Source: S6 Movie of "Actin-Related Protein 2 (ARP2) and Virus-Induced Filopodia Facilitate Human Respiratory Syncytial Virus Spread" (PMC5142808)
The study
The authors use siRNA to deplete ARP2, a subunit of the actin-nucleating ARP2/3 complex, in human lung epithelial A549 cells, infect the cells with RSV, and test what the depletion does to infection and to the cells.

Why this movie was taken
It is the ARP2-knockdown, infected condition of a live-imaging set that also has control-siRNA and mock-infected movies. The cells stably express an actin-binding peptide fused to red fluorescent protein (red, F-actin). They were transfected with ARP2 siRNA for 48 h, then infected with RSV carrying a GFP gene (0.1 infectious units per cell). Green is GFP made in infected cells; yellow or orange is red and green overlapping. Single-panel confocal view, one frame about every 6 min, starting about 24 h after infection. The printed clock runs from 0:00:00 to 20:03:07 (h:min:s). Scale bar 50 µm.

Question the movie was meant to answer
In ARP2-depleted cells, how do infected and uninfected cells behave over time in shape, cell surface, actin and position, and does the set of green cells change?

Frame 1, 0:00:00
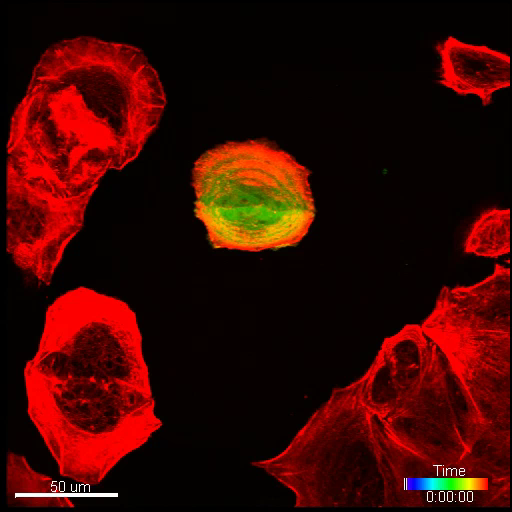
RSV enters an airway epithelial cell, replicates in its cytoplasm and leaves mainly by budding or by spreading to neighbours it touches. GFP reports viral gene expression, while the actin-binding peptide shows the F-actin that shapes and moves the host. ARP2/3 normally nucleates branched actin, which pushes out lamellipodia; formins and myosin II can still build and contract unbranched bundles without it. Depleting ARP2 therefore tests whether infected cells need branched actin to change shape, move or extend protrusions, and whether infection can then reach new cells.

About 24 h after infection, GFP is confined to one isolated island, probably two adjoining cells, perhaps recent daughters, meeting at a straight boundary, with stronger GFP in one. Actin runs in concentric arcs around their centres, suggesting contractile bundles, and their edge is compact with only short spikes and no long protrusions. The GFP-negative cells, which may be uninfected or too early in infection to show GFP, are spread in small groups with stress fibres, cortical actin and some broad margins. Bare substrate separates the island from them, so contact spread would require something to bridge that gap. One frame cannot show motility, or how completely ARP2 was lost in each cell.

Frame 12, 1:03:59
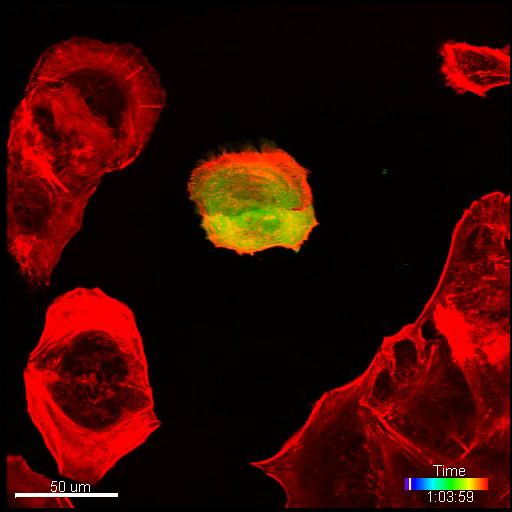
The infected pair remodels its edge without leaving its place, while a GFP-negative cell at the far side of the gap spreads quickly. That cell starts compact and apart from the neighbouring group. It pushes out a faint sheet by about 12 min, reaches the group by about 23 min, and by 35 min is flat with a smooth, concave, actin-rich rim, which suggests a myosin-tensioned cable strung between adhesions. Fast spreading is therefore still possible here, perhaps through formin-built actin or because this cell kept some ARP2; the movie cannot separate these.

In the infected pair the concentric arcs become less distinct and the lower margin turns scalloped between short points, as expected when contractile cortex pulls against fixed adhesions. A dim fringe lies beyond the actin-rich upper edge by 1:04, probably retraction fibres or thin ruffles. The pair extends no long protrusion, bare substrate still isolates it, and no new cell shows GFP.

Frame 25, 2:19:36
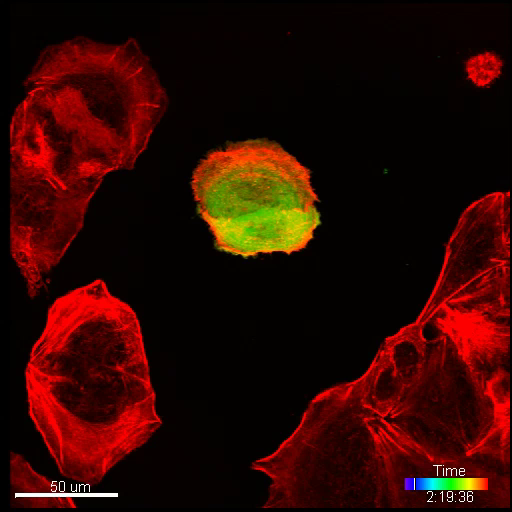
A GFP-negative cell standing alone near the far side of the gap gives up its spread shape and rounds. It covers about 700 µm² of the field until about 1:56, then draws in suddenly and is a compact ball of under 300 µm², with speckled cortical actin, by 2:08. Timing and shape fit mitotic rounding, when RhoA and myosin II stiffen the cortex as adhesions are released; detachment or early death remains possible until it divides or respreads. ARP2 depletion has not blocked this contraction.

The infected pair stays put while its upper margin cycles: the dim fringe is replaced by a fuller actin-rich edge at 1:15, returns by 1:27, and alternates again later. This suggests repeated protrusion and retraction, though small focus shifts could contribute. The concentric arcs persist, so their earlier fading was probably temporary.

The GFP-negative cell below draws its rounded upper margin into a point and shows clearer bundles, probably reflecting tension on an adhesion. GFP remains confined to the isolated pair, which has made no long protrusion.

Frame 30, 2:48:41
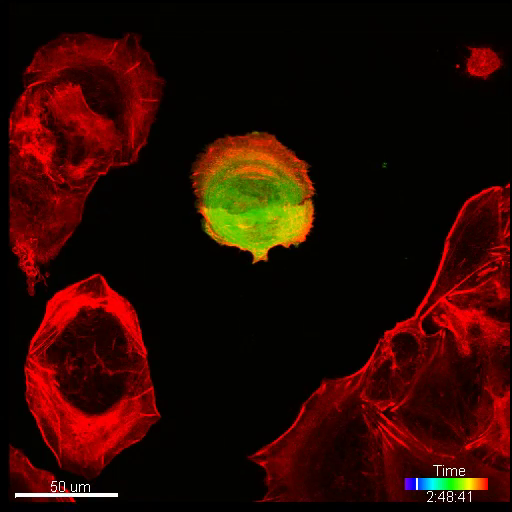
The lower infected cell now pushes and pulls at its edge without leaving its place. Its nearly straight free margin bulges outward by 2:37. By 2:43 the margin has drawn back into concave curves on either side of a short point, which widens into a stub about 6 µm long by 2:49. This sequence fits a thin protrusion that retracts except where an adhesion holds, with myosin II tensing the cortex between anchors. A spike beside the boundary with its partner sharpens, broadens, sharpens again, and is gone by 2:49, so these extensions are short-lived. Depletion has not abolished edge protrusion here, though residual ARP2 could contribute, and nothing approaches the length needed to cross the gap.

The rounded GFP-negative cell has stayed compact for about 40 minutes without visibly dividing or respreading. Mitotic arrest, detachment and death therefore remain possible alongside normal mitosis. Its smoother texture at 2:49 could be a focus change, since actin in other cells also looks different in that frame. GFP stays confined to the isolated pair.

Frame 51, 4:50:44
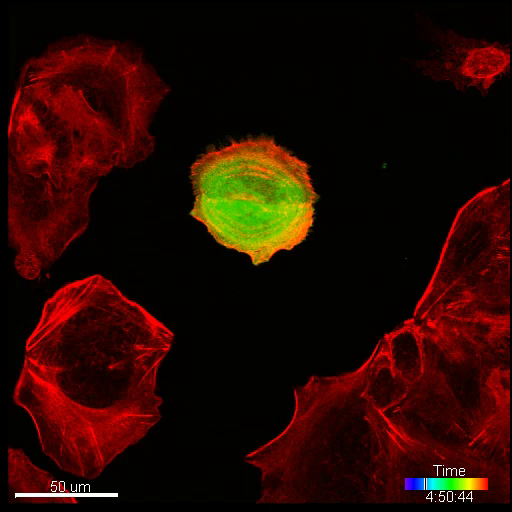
The rounded GFP-negative cell at the far side of the gap is respreading, which argues against the earlier possibility of death. Its area starts to rise again from about 2:54, roughly doubles by 3:29 as a faint fringe appears, and by 4:51 a broad, ragged sheet reaches about 30 µm from an oval body outlined by actin. No second daughter is visible, so mitosis is unproven, though one could lie outside the field.

The large GFP-negative cell below the infected pair builds a new corner. A small point at 3:23 lengthens into a beak that reaches about 10 µm beyond the old edge by 3:46 and then holds its tip in place. The concave edge above it fills in and straightens, and bundles converge on the tip. Probably a new adhesion held there, letting myosin II tension the cortex and realign the thick actin arc into straighter stress fibres, which would not need branched actin.

The infected pair stays put, keeping its lower stub and gaining a lasting point beside the boundary. GFP in the dimmer partner moves closer to its neighbour's, probably reflecting accumulating viral expression, but no new cell shows GFP.

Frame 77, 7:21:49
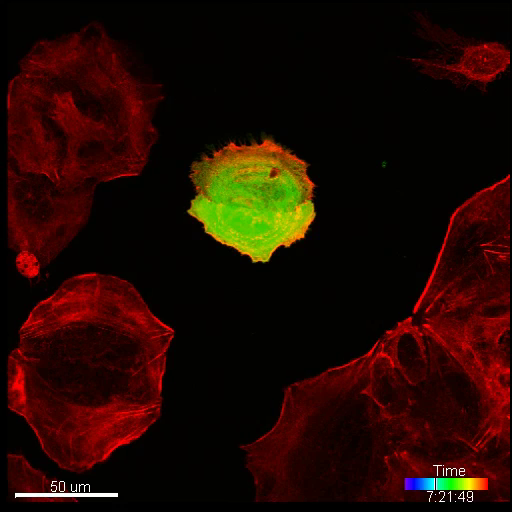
The large GFP-negative cell below the infected pair relaxes its angular, tensioned shape and spreads between its old corners. A lobe pushes from its far flank by 5:14 and the upper margin starts to bulge. By 6:06 many straight bundles have faded, and arcs parallel to the margin gradually replace them under a rounded dome. The corner built earlier persists, so probably some adhesions hold while others turn over, and myosin II gathers new lamellar actin into arcs. Residual ARP2 or formins could supply it.

The isolated GFP-negative cell stops advancing. Its ragged sheet keeps the footprint it had at 4:51, while one thin, actin-rich process about 30 µm long becomes clearer along it and the body rounds. The process probably condensed within the sheet as the cell body drew back, rather than growing out anew.

The infected pair stays put. A GFP-excluding spot appears in the upper cell by 6:29, reaching about 5 µm; a vacuole is plausible, though its identity is unknown. GFP in this dimmer cell keeps rising, by about a fifth, as viral expression continues; its neighbour's has reached the display maximum, so the true difference can no longer be read. No new cell shows GFP.

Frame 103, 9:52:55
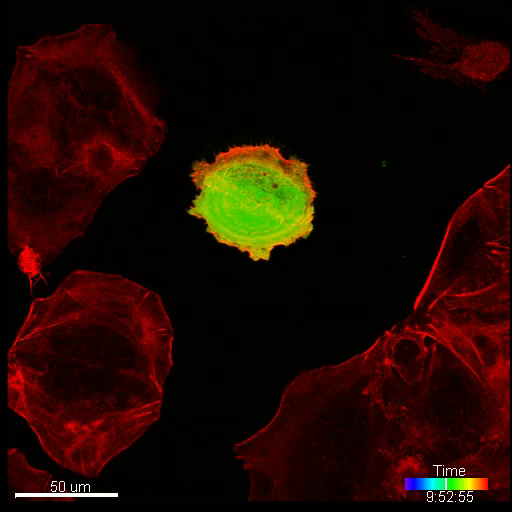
The large GFP-negative cell below the infected pair assembles and takes apart a dense actin cluster inside its lower lobe. A patch appears by 7:45, opens into loops by 8:14, is strong at 8:37, weakens by 9:01, flares again by 9:30 and fades by 9:53. Its form suggests dorsal ruffles or macropinocytic cups, although a focus at the basal surface is possible. Dorsal ruffles usually need ARP2/3, so residual ARP2 may act here. The cell's old beak holds until 9:30, then is absorbed into a rounded margin, probably as its adhesion releases.

A small, rounded GFP-negative body nearby grows spikes up to about 10 µm from 8:37.

In the infected pair, the boundary tilts and blurs at one end. The dimmer cell's GFP is still rising toward its neighbour's, which sits at the display maximum, so the two look more alike than they may be. A step in GFP and a stretch of boundary actin remain, so rearrangement or overlap is likelier than RSV F-driven fusion. The GFP-excluding spot shrinks, with a smaller one beside it, consistent with vesicle remodelling. The pair keeps only short spikes, and no new cell shows GFP.

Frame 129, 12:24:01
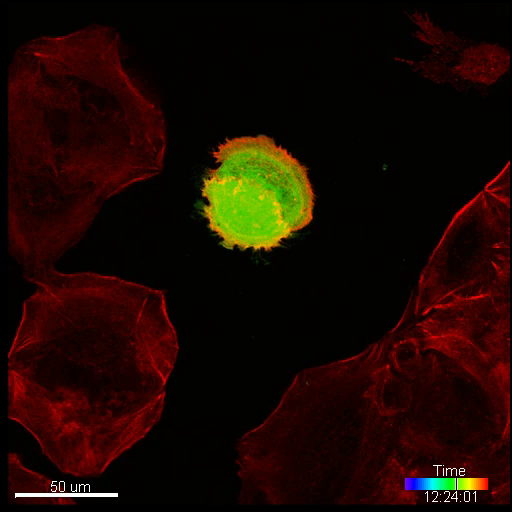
The two infected cells trade ground and show a distinct boundary again, so they had not fused. The lower, stronger-GFP cell changes little until about 11:32, then draws in, its outer flank retreating about 6 µm by 12:24. Faint GFP-positive tufts remain beyond its new edge, probably retraction fibres or membrane left on old adhesions, as myosin II pulls the cortex inward. The dimmer partner meanwhile pushes its outer margin out by about 4 µm and curves around its neighbour as a crescent, so the pair's total area falls by less than a tenth. Actin marks the contact between them. Early rounding of the lower cell from viral stress is possible, as is mitotic rounding or ordinary contraction.

The small spiky GFP-negative body lengthens its processes to about 15 µm by 11:32 and disappears between 11:43 and 11:49, perhaps detached. Two neighbouring GFP-negative cells now meet there, their margins drawn into concave edges, suggesting tension across the new contact. Below, the large cell's lower actin cluster keeps flaring through the interval, and a second builds at its flank from about 11:26 and is still present at 12:24, so this actin assembly is sustained. No new cell shows GFP, and bare substrate still isolates the pair.

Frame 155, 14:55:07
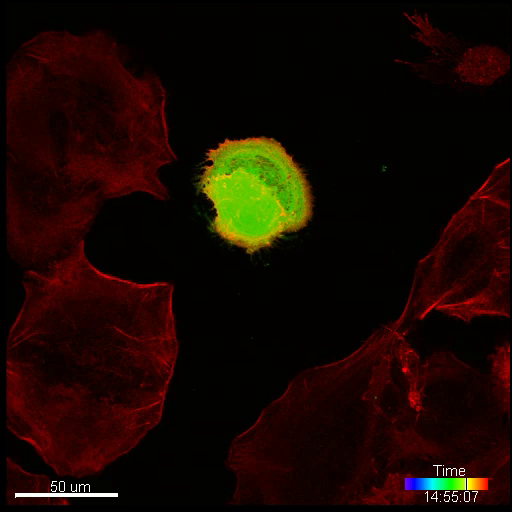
A GFP-negative cell across the gap pulls out of its group abruptly. Within a single interval of about 6 min, between 14:49 and 14:55, it vacates the wedge between its neighbours, and an actin-rich mass now sits at the field edge, probably its recoiled body. This fits tension breaking weakened adhesions or cell contacts, though mitotic rounding is possible. Beforehand, an actin ring about 12 µm wide at their junction breaks into a meshwork by 13:16 and a trailing speckled clump by 13:40; bright remnants stay behind, perhaps torn membrane or retraction fibres.

Opposite, a GFP-negative cell extends one point by 13:40 and a second by 14:03, with a concave edge between them, suggesting tension between new adhesions. This narrows the bare gap to the infected pair to about 12 µm, so an uninfected-looking neighbour is closing the distance.

The infected pair stays put. The dimmer cell spreads over the notch beside the boundary while its partner's flank indents, so the earlier contraction has not progressed to full rounding. No new cell shows GFP.

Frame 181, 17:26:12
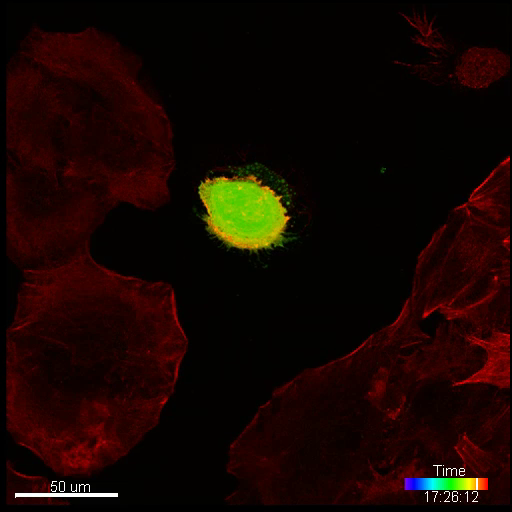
The dimmer infected cell contracts, touches an uninfected-looking neighbour by a thread, then ruptures. Its outer margin snaps inward about 7 µm between 14:55 and 15:01, trailing radial retraction fibres, and gaps open beside its partner by 16:11. From about 15:53 thin threads lengthen from its flank; one, about 12 µm long, appears to meet the nearest GFP-negative neighbour from 16:16 to about 16:51. Contact spread therefore had a brief opening, though nothing shows that virus crossed.

Between 16:39 and 16:51 the cell's diffuse GFP falls by about 60%, while its actin web keeps its shape and then fades in place by 17:26, leaving GFP-positive specks. Losing soluble GFP before the cytoskeleton fits plasma-membrane rupture better than detachment or rounding out of focus. Necroptosis, a lytic death reported in RSV-infected airway cells [PMC9194532], is possible, but this movie does not identify the pathway. The set of GFP-positive cells shrinks because a host cell is lost, not because viral expression is silenced.

Across the gap, the actin-rich mass at the field edge respreads with spikes by 16:11, and bundles later border a concave edge, so its earlier withdrawal was not terminal. The neighbour nearest the infected cell fills its two-pointed edge into a blunt lobe. No new cell shows GFP.

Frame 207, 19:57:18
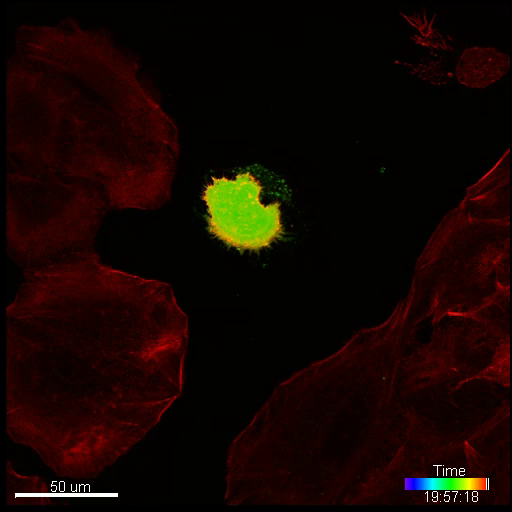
The surviving infected cell caves in along the side that faced its lost partner, while the rest of its margin stays anchored. That flank flattens, dents by 18:18 and forms a notch roughly 9 µm across by 19:05, which persists to 19:57. Probably adhesions fail locally and myosin II draws the cortex inward between those that hold. Early viral damage is possible, but retained GFP and short actin spikes argue against lysis so far. The partner's specks stay put, supporting membrane left on the substrate.

The large GFP-negative cell replaces its single flank tip with a flatter edge between two corners by 19:34, and actin condenses behind it into a streak by 19:57, suggesting redistributed adhesions and contractility. The isolated GFP-negative cell's already beaded processes break up further beside its nearly motionless body, so slow degeneration is possible.

The nearest neighbour now lies about 14 µm away, and no new cell shows GFP. The neighbour touched by the thread also stays GFP-negative, but only about three hours have passed, probably too few for a new infection to show. This field alone therefore cannot show that ARP2 loss blocked spread; the control movies must test that.

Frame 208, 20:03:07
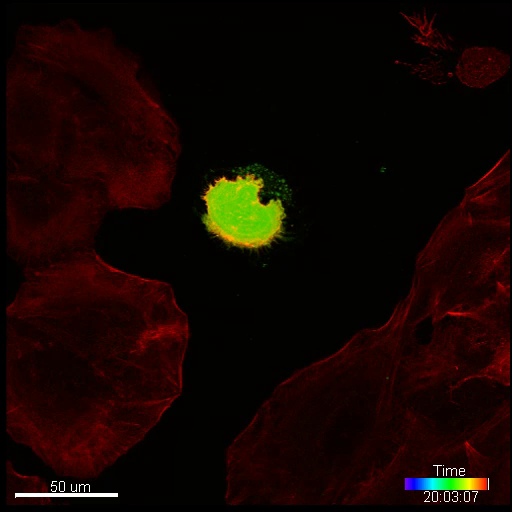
The surviving infected cell still holds its adhesions and remodels its edge at the end, so the notch has not led to collapse in this last six minutes. The notch persists, slightly more enclosed as its lips turn ragged, and a small fringe swells on the flank facing the nearest neighbour. Retained GFP and short actin spikes suggest an intact, active cortex, although one frame cannot separate repair from flicker.

The large GFP-negative cell keeps its actin streak, and its upper concave rim looks smoother and more continuous, probably a cable under myosin tension.

Over 20 hours, these cells spread, contracted and built bundles, so depletion did not stop actin remodelling, though residual ARP2 is possible. The infected cells barely travelled and mostly made short spikes; one briefly touched a neighbour by a thin thread before it lost its GFP and broke down, and no new cell showed GFP. With about 14 µm of bare substrate remaining, that fits limited spread but cannot attribute it to ARP2 without the controls.

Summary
RSV makes its proteins inside a host cell whose F-actin and myosin II set its shape, grip and contact with neighbours. About 24 h after infection, GFP marks two adjoining cells on bare substrate. The pair's centre moves less than 3 µm in the first 14.8 h while thin margins extend and retract between points that are probably adhesions; the lower cell forms a stub about 6 µm long by 2:49. GFP in the dimmer cell rises toward its neighbour's, but a boundary persists, arguing against fusion. From 14:55 the dimmer cell contracts, sends a thread about 12 µm long to an uninfected-looking neighbour (16:16 to about 16:51), then abruptly loses its diffuse GFP by 16:51 while its actin web stays and fades. This fits membrane rupture. Its partner becomes notched by 19:05 but persists.

GFP-negative cells are more changeable. One spreads within 35 min; another rounds by 2:08, respreads to a sheet about 30 µm long by 4:51, then hardly moves as its processes bead. A large cell exchanges straight bundles for arcs around 6:06, and one cell withdraws within six minutes by 14:55, then respreads. Contraction and spreading therefore continue after ARP2 siRNA, using formins, residual ARP2 or both. Fibroblasts lacking the complex still spread, using formin-driven filopodia [PMC7882613].

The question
Partly answered. Infected cells keep short spikes, stay nearly in place and contract; one makes a brief thread and is lost, and the other is notched at 20:03. GFP-negative cells spread, round, retract and rebuild bundles. Overall actin dimming may be photobleaching, so it is not evidence of F-actin loss. The GFP-positive set falls from probably two cells to one, with no new positive cell. In the control-siRNA infected movie, infected cells travel (one about 50 µm in 4.6 h), extend long tails, and a cell without visible GFP becomes positive at about 3:30. In the mock-infected ARP2-siRNA movie, cells also mostly stay in place for 24 h. The immobility here thus fits ARP2 depletion better than infection, but each condition is one field. Contact spread was barely tested: one thread touched a neighbour for about half an hour, only three hours before the end.

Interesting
1. One infected cell loses diffuse GFP within about 12 min, before its actin fades, and leaves GFP-positive specks from 16:51 to 20:03. Membrane rupture is likely (fairly confident); necroptosis is one candidate, and the specks may be membrane-bound remnants. A membrane-impermeant dye with staining for phosphorylated MLKL, RSV F and N would test this.

2. A thread from that cell reaches a GFP-negative neighbour shortly before the rupture. The contact is clear in the imaged plane for several frames, but whether the thread grew actively or was freed by retraction, and whether it carried virus, is unknown. Faster imaging with labelled membrane and virus, followed for longer, would tell.

3. Dense actin clusters flare repeatedly in the large GFP-negative cell from 7:45, with a second at its flank from about 11:26, and the lower one still recurs late in the movie. Their identity as dorsal ruffles or macropinocytic cups is uncertain. They could reveal residual ARP2/3 activity, or actin assembly without it. Three-dimensional imaging with dextran uptake, single-cell ARP2 staining and CK-666 would test this.

